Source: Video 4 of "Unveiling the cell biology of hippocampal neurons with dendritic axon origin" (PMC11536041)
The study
The authors use dissociated rat hippocampal neurons to study axon-carrying-dendrite (AcD) neurons, whose axon comes off a dendrite instead of the cell body. The shared root between the soma and the axon/AcD branch point is called the stem dendrite. They examine how these cells develop and how their axon initial segment (AIS) is built and works.

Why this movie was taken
To follow growing microtubule plus ends in the different compartments of one live AcD neuron, at about two weeks in culture. The cell expresses EB3-tdTomato, which binds growing plus ends; signal is dark on a light background. The AIS was identified separately by live neurofascin antibody labelling. Two panels show the same field; how they differ in acquisition (for example in focus) is not stated. A: black arrow, axon; pink arrowhead, stem dendrite; yellow arrowhead, AcD. B: black arrowhead, AIS; cyan arrowhead, regular somatic dendrite. Spinning-disc confocal; printed clock 00:00 to 05:00 (5 min) over 301 frames, so about 1 s apart (the methods give 1.3 s). Scale bars 15 µm.

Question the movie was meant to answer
In which direction or directions do microtubule plus ends grow in each marked compartment, and do the compartments differ?

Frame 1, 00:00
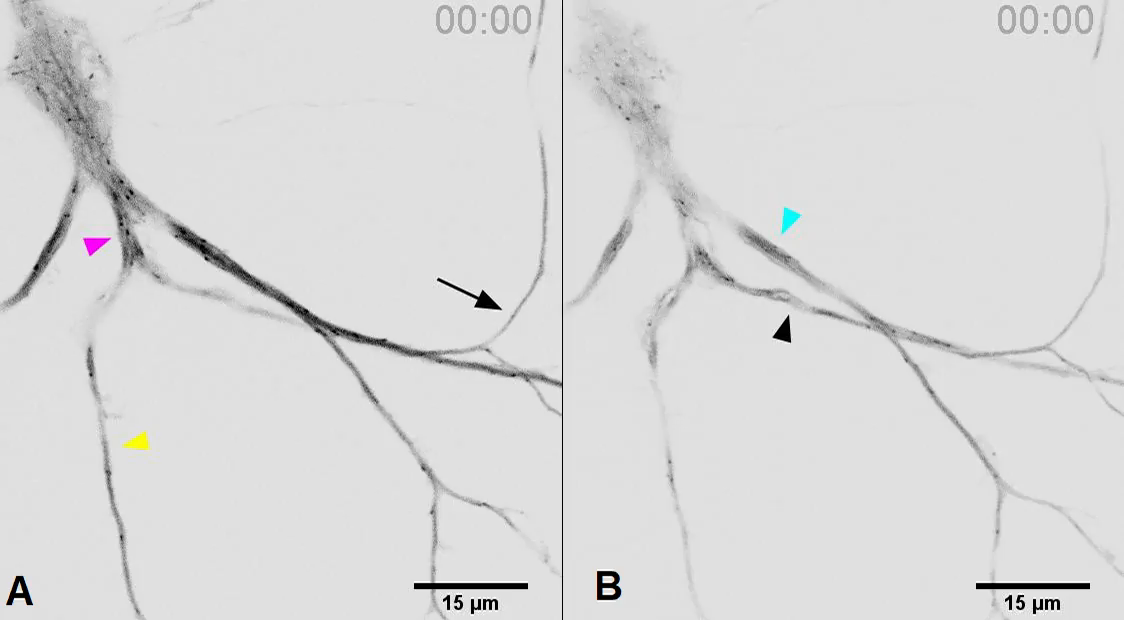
This neuron sends its axon off a dendrite: the soma gives rise to a short stem dendrite, which forks into the AcD and the axon, whose first stretch is the AIS. Regular dendrites leave the soma separately. Microtubules are the tracks for kinesin and dynein, so their orientation helps decide which cargo enters each branch. EB3 binds the stabilising cap of a growing plus end and leaves as the lattice matures, so each comet's travel reveals that microtubule's polarity. In other mammalian neurons, axonal plus ends point almost uniformly away from the soma, whereas dendrites hold mixed orientations. The stem dendrite must supply both kinds of process, so the open question is which pattern it and the AcD adopt.

Microtubules are already polymerising in several compartments: discrete EB3 puncta and short streaks dot the soma, stem dendrite, regular dendrites and AcD, over a diffuse signal that is probably mostly unbound EB3. The AIS and the AcD base look faint in A but clearer in B, probably because of focus, so faintness need not mean fewer growing ends. Where the axon meets the somatic dendrite, their comets may be hard to assign. One frame shows where ends are growing, but not yet in which direction.

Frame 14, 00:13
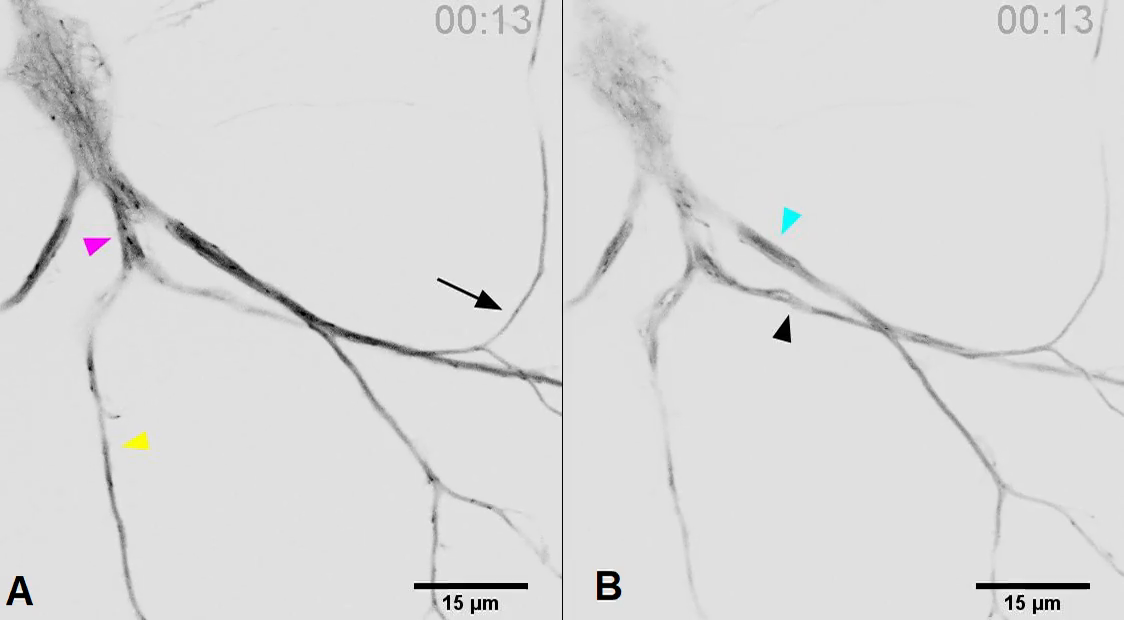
The stem dendrite's growing microtubule ends all head away from the soma in these first seconds. Its EB3 comets are close together but keep their order, and each shifts about 1 µm toward the fork by 00:13, roughly 0.1 µm/s, within the usual range for neurons. The AIS, followed in B, also carries ends growing away from the fork. Both therefore begin with the axon-like, plus-end-out pattern.

The regular dendrite differs: some comets move outward while others move toward the soma along the same shaft. The AcD shows both directions too, with a strong comet running outward along its distal stretch and a weaker one moving back toward the fork. Opposed microtubules therefore share these two dendrites.

A microtubule also grows into the AcD's small side protrusion. Its comet enters from the shaft at about 00:04 and runs about 1 µm toward the tip by 00:13. In other hippocampal neurons, dynamic microtubules invade spines in this way (PMC3214068). At the edge of the soma, one dark spot stays put over the last few seconds, probably a stalled end.

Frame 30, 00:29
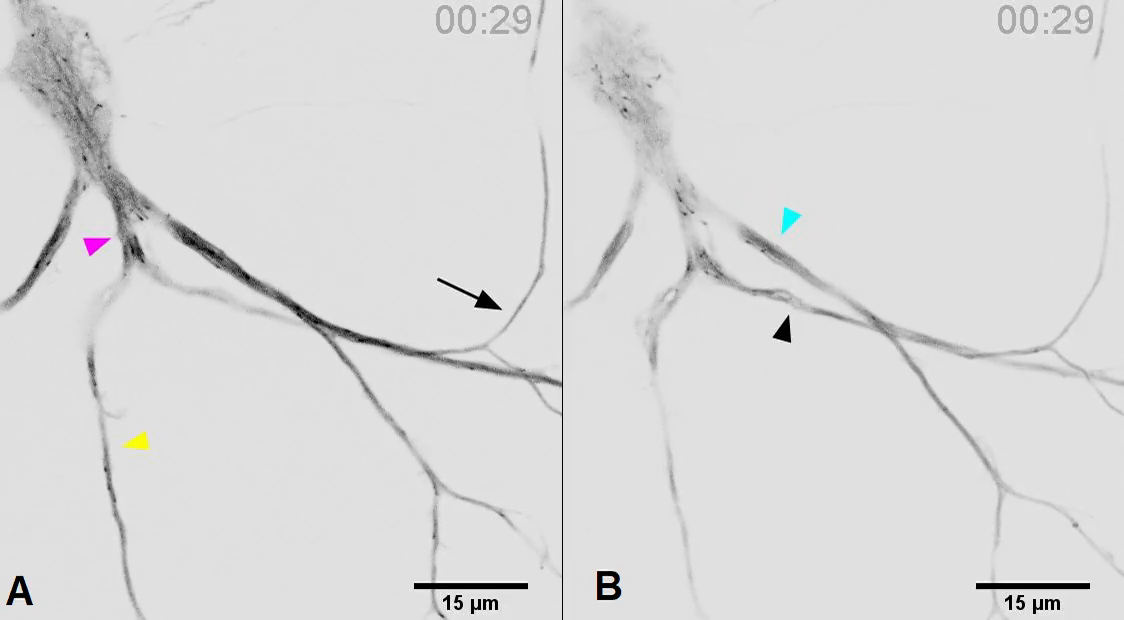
Growing ends in the stem dendrite continue outward and converge on the fork. By 00:18–00:29 several EB3 comets lie side by side as short streaks just before the branch point, having advanced there from the middle of the stem at about 0.1–0.15 µm/s. Neighbouring microtubules in this bundle are thus elongating together with the same polarity.

The AcD's side protrusion loses its growing end. The comet reaches the tip by about 00:16, stays there until about 00:22 and has faded by 00:26, leaving the protrusion itself in place. The end probably met the tip and lost its EB3 cap. The invasion lasted only about 20 s.

The soma-edge spot that stayed put earlier is gone, as expected if a paused end lost its cap. Short streaks in the web between the stem and regular dendrite also creep outward and slow at its free edge. In B, the first part of the AIS keeps carrying comets away from the fork, while the regular dendrite still carries comets both ways, including one long run toward the soma.

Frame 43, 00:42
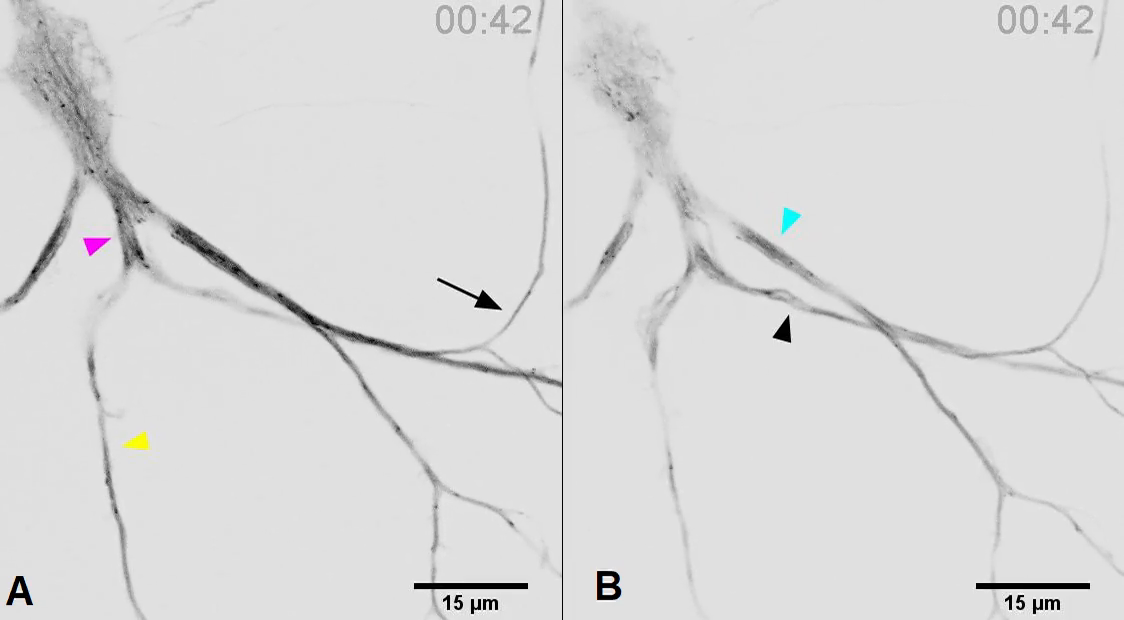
Growing microtubule ends pass from the stem dendrite toward the axon. On the axon-facing side of the fork, several EB3 comets follow one another between 00:29 and 00:42. They advance at about 0.1 µm/s along the same path, so a spot seems to linger there when a new end takes the place of one that has moved on. The plus ends at the axon's entrance therefore point away from the soma. A further comet starts down the stem at about 00:33, replacing those at the fork.

The AcD base shows the opposite traffic in B, where from about 00:34 a comet moves back from the AcD toward the fork. Farther along, strong AcD comets continue outward. This dendrite therefore holds microtubules of both orientations, although most visible growth is outward.

In the soma, EB3 puncta lie along lines converging on the dendrite bases, consistent with bundles funnelling into the neurites. The regular dendrite carries comets in both directions. In the AIS, spots near the fork and farther along move outward, with none seen to reverse.

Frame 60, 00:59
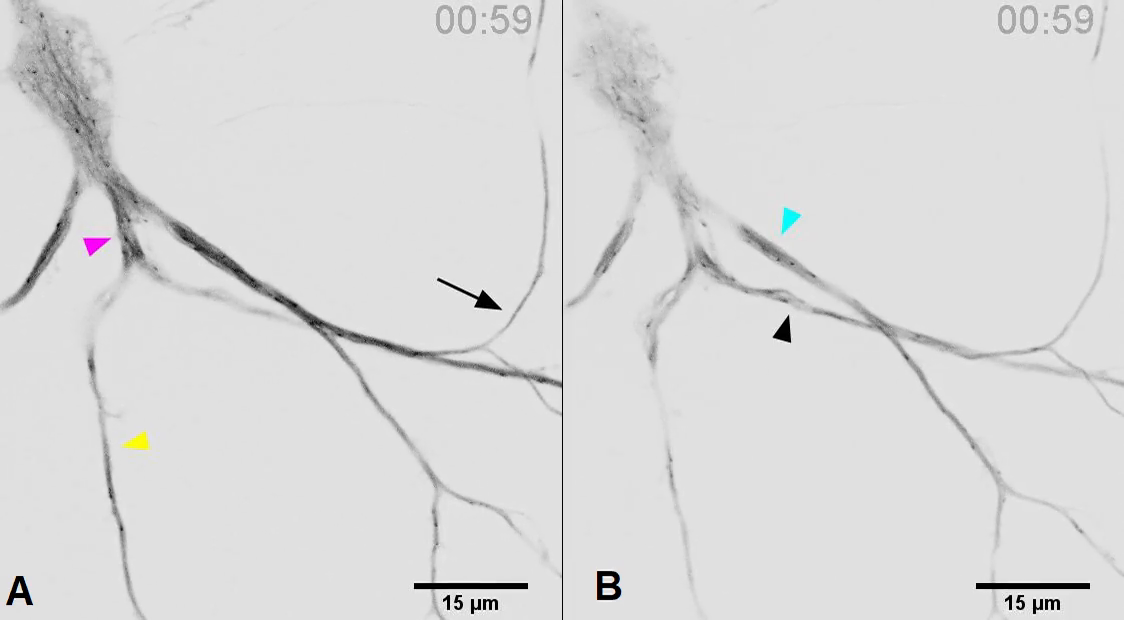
The axon receives growing microtubule ends directly from the stem dendrite. Comets that reached the axon-facing side of the fork by 00:42 continue into the axon's base by 00:59, at about 0.1 µm/s, and B shows another crossing from the fork into the start of the AIS. The punctum noted earlier at the fork thus moved on. Behind it, a comet that entered view at 00:33 keeps travelling down the stem.

In the web joining the stem to the regular dendrite, growth is slower. Small EB3 puncta recur near its edges with little net advance, probably because microtubules splay from the bundle toward the cortex and slow there or lose their caps.

In the AcD, the comet near the base keeps moving toward the fork in B, and from about 00:54 another runs inward past outward-moving comets farther along. The regular dendrite likewise carries a long inward run against outward ones. Dendrites of both kinds therefore mix orientations here, whereas the stem and AIS show only outward growth in this interval.

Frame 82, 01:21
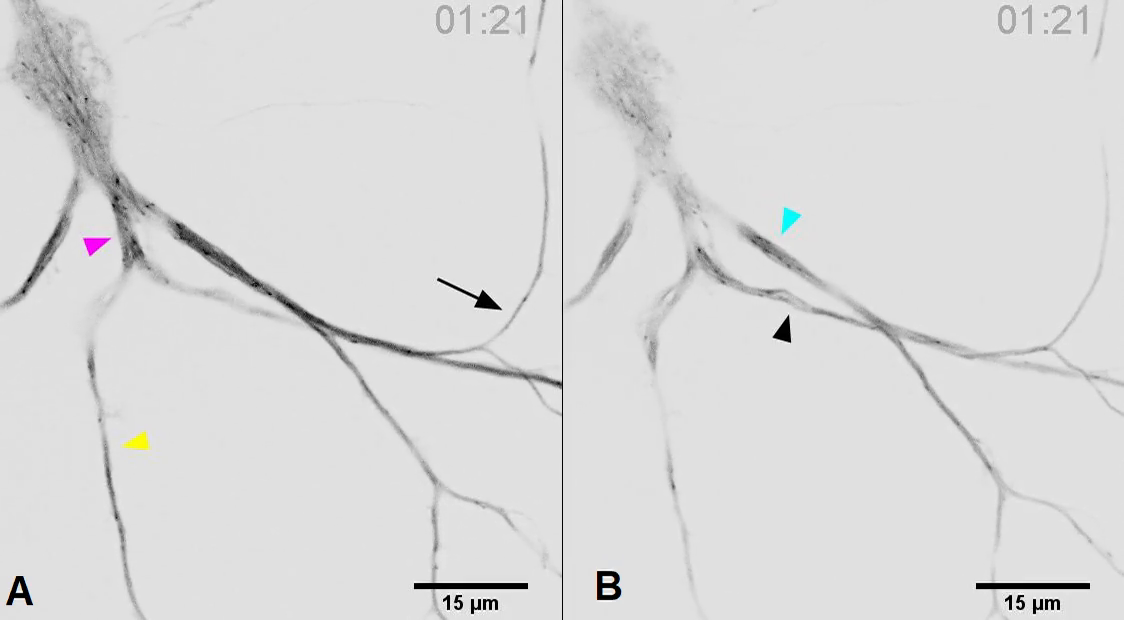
The stem dendrite becomes rich in growing ends, nearly all of them pointing away from the soma. Distinct EB3 comets in its soma half rise to about six at once around 01:10–01:15 and advance toward the fork. One is an exception. From about 00:58 a comet moves from the inner edge of the web into the stem and then toward the soma, at about 0.1 µm/s. At least one microtubule here thus has the opposite polarity, and its path suggests that some microtubules run between the web and the stem.

Comets cross the fork into the axon's base and keep going in B, where several outward runs occupy the first part of the AIS.

The dendrites remain mixed. In the AcD, one end grows back toward the fork while a stronger comet beyond it keeps running outward. In the regular dendrite, a prominent comet leaves the web and heads outward while others approach the soma. A persistent difference is emerging: dendrites with traffic both ways, and a stem and AIS with almost only outward growth.

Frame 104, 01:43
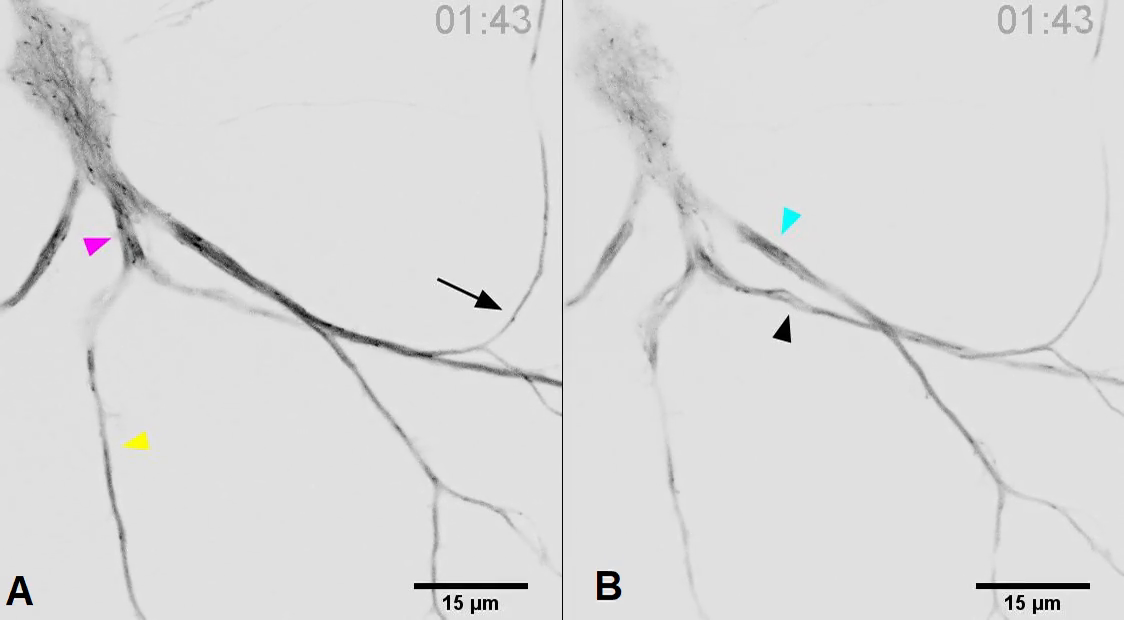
The regular dendrite shows its mixed microtubule polarity clearly. The dark punctum near its base at 01:25 is a comet growing outward: it has moved steadily since about 00:58 and advances more than 1 µm by 01:36, at about 0.12 µm/s. Another comet meanwhile grows toward the soma along the same shaft, at a similar speed. Opposed tracks lie side by side, so a kinesin could carry cargo either way depending on which microtubule it binds. In other hippocampal dendrites, the dynamic microtubules are mostly plus-end-out and the stable ones mostly minus-end-out (PMC5746200).

The stem dendrite keeps renewing outward-growing ends, with several in its soma half through 01:43 and others at the fork. In B, comets continue outward along the first part of the AIS.

In the AcD, one end near the base grows inward from about 01:16, covering about 2 µm toward the fork by 01:43. Beyond it a short run and at least two long ones head outward. Outward growth dominates, but inward growth is real.

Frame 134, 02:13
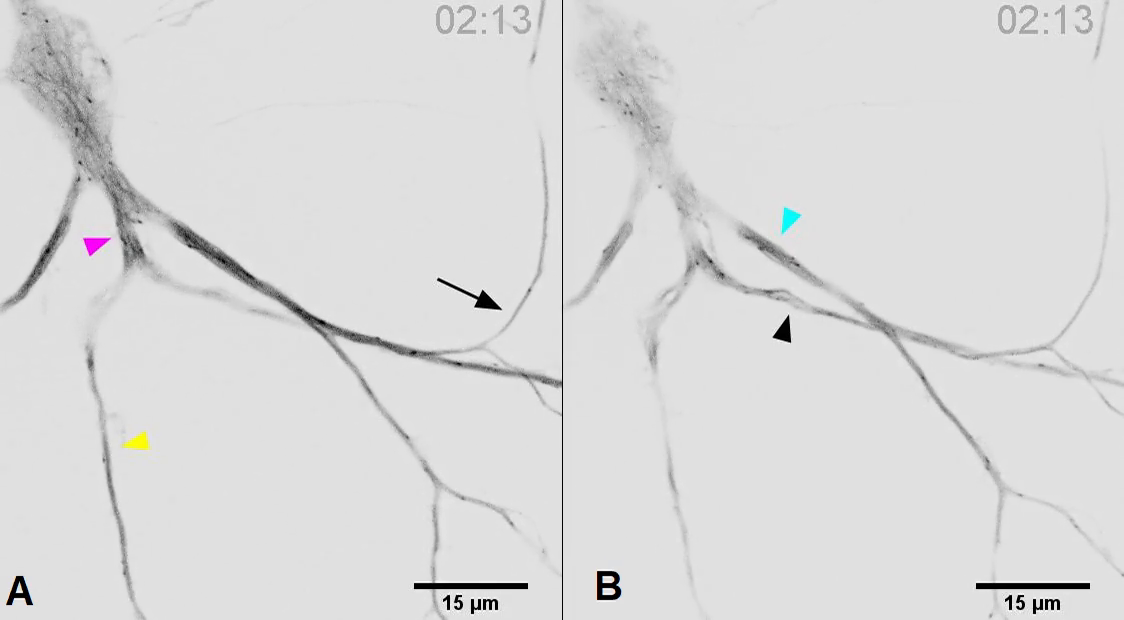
The stem dendrite's supply of growing ends thins out toward the close of this interval. EB3 comets travel down it and reach the far edge of the fork at about 01:54–02:03, but by 02:05–02:13 only one or two distinct ends remain in its soma half. Those that left probably grew on or lost their caps, and few new ones have followed. The regular dendrite's EB3 contrast stays steady, so a general focus change is unlikely to explain the gap.

The AIS is still served: in B one comet that passed the fork at about 01:43 advances steadily away from the soma, and another follows it. In the web, a punctum creeps less than 1 µm after about 02:05, so ends still slow where microtubules splay from the bundle.

The AcD's dark punctum near its marked stretch at 02:13 belongs to a comet that has been growing outward since about 01:08. It is a different end from the one nearer the fork at 01:43. A still longer AcD run has continued since 00:44. Microtubules in this dendrite can thus elongate for more than a minute without interruption. The regular dendrite keeps mixing outward and inward runs.

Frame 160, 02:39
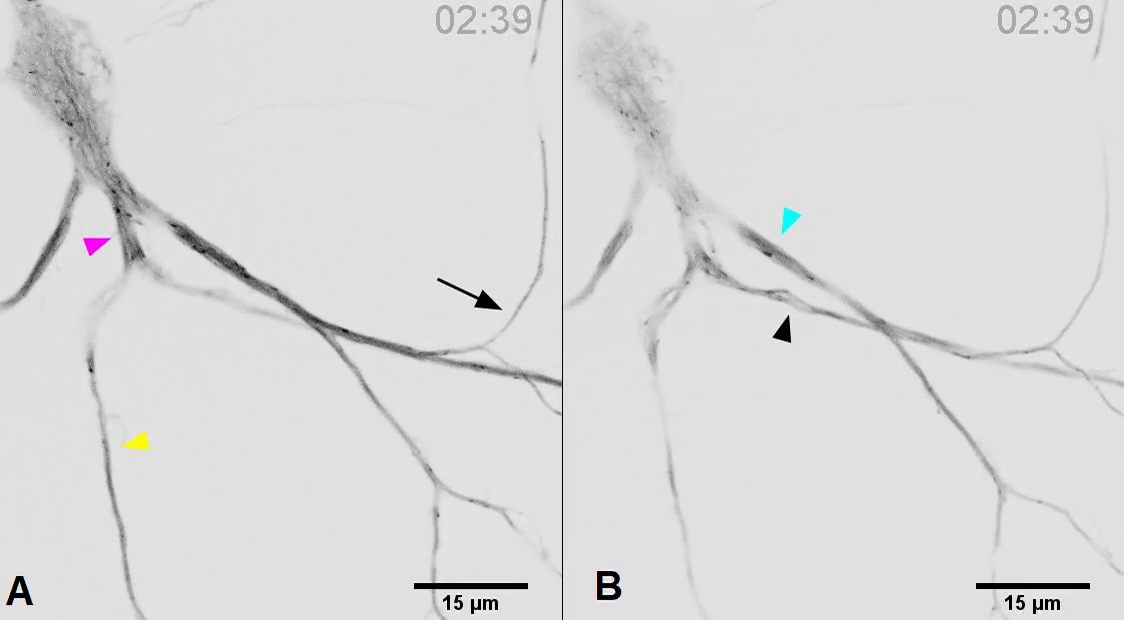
The stem dendrite refills with growing ends after its sparse spell. From about 02:20 EB3 comets reappear in its soma half, reach about six by 02:30–02:39 and all advance toward the fork, so the order soma end, fork, soma end is successive outward growth. In the web, an end creeps less than 1 µm after about 02:23, again slowing at the free edge.

The AcD's punctum that sharpens at 02:35 is not paused. It has been growing outward from the proximal AcD since about 02:26 at about 0.1 µm/s, so it moves only about 0.4 µm between 02:35 and 02:39. In B, the base of the AcD shows a spot beginning to drift back toward the fork, so inward growth there may be recurring.

The runs I can follow in the regular dendrite during 02:22–02:35 are outward, so the streak and the punctum nearer the soma are probably two different ends. The AIS carries several comets moving outward together in B. Plus-end-out growth continues through the stem and AIS.

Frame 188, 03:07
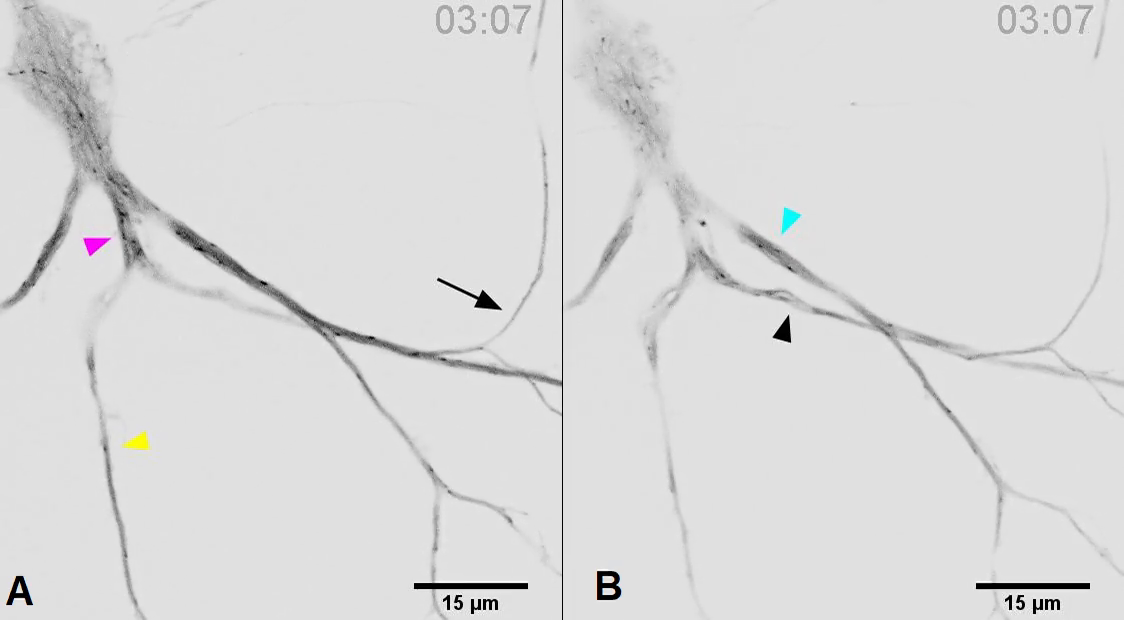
The stem dendrite sends a convoy of growing ends toward the fork. Several EB3 comets line its soma half from about 02:48 to 03:02 and advance in parallel at about 0.11–0.14 µm/s. One has been followed since 02:25 over most of the stem. Some ends therefore cross nearly the whole root and can supply the branches without starting anew within it.

The AcD's comet that sharpened at 02:35 keeps growing outward until about 02:56, about 3 µm in all, before it can no longer be followed. At the AcD base, B shows a comet moving the other way, into the fork, until about 02:57. Another regular dendrite gives the clearest inward growth: from about 02:43 one end advances steadily toward the soma at about 0.14 µm/s, against outward comets.

In the AIS, several comets progress outward in B. In the web, a strong punctum develops in B at 03:04–03:07 that is much weaker in A, so the panels probably sample different depths and an end can leave view simply by leaving focus.

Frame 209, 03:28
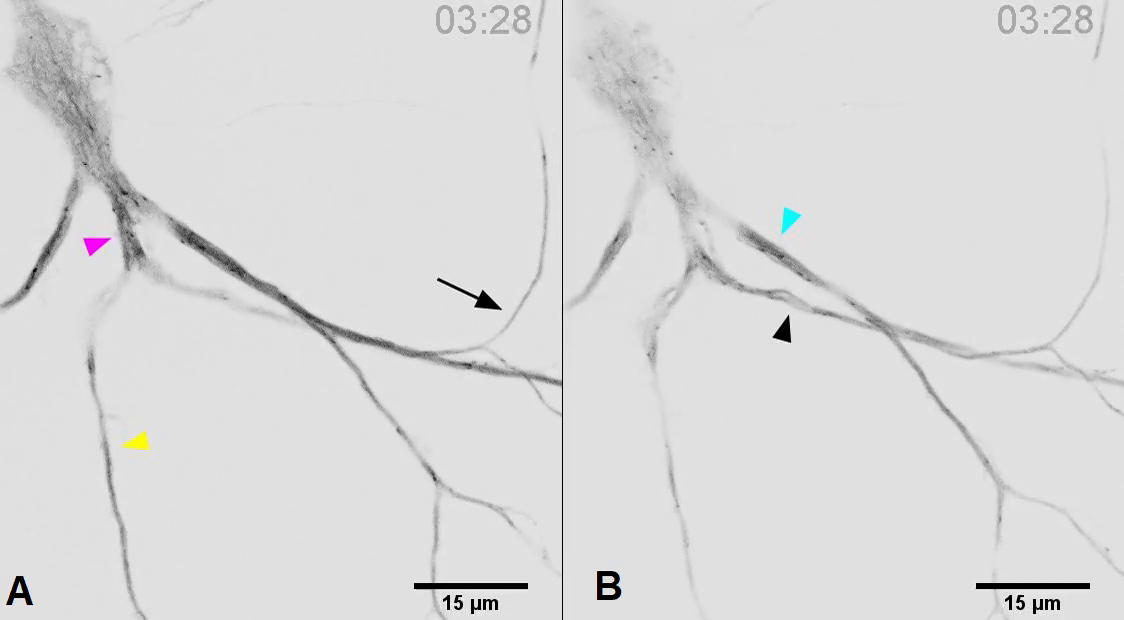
The convoy of growing ends reaches the stem dendrite's fork. Several EB3 comets arrive side by side by 03:14–03:20, having moved down the stem over the previous half minute, and fewer remain by 03:28 while others follow behind. In B, comets that had passed the fork continue outward along the start of the AIS, so some stem microtubules do extend into the axon.

The AIS is carrying directed traffic of its own: one comet covers about 2 µm during this interval, and another sets off near the AIS marker at about 03:20, both away from the soma at about 0.1 µm/s. A weaker spot that keeps its place between them is probably a paused end or a local EB3 accumulation.

The strong web punctum in B hardly moves from 03:07 to 03:14, then weakens. The end has probably stalled at the web's free edge.

In the proximal AcD, the spot seen at 03:24 is an end that started outward at about 03:17. In another regular dendrite the long inward run continues. The dendrites still mix directions, whereas the stem and AIS do not in this interval.

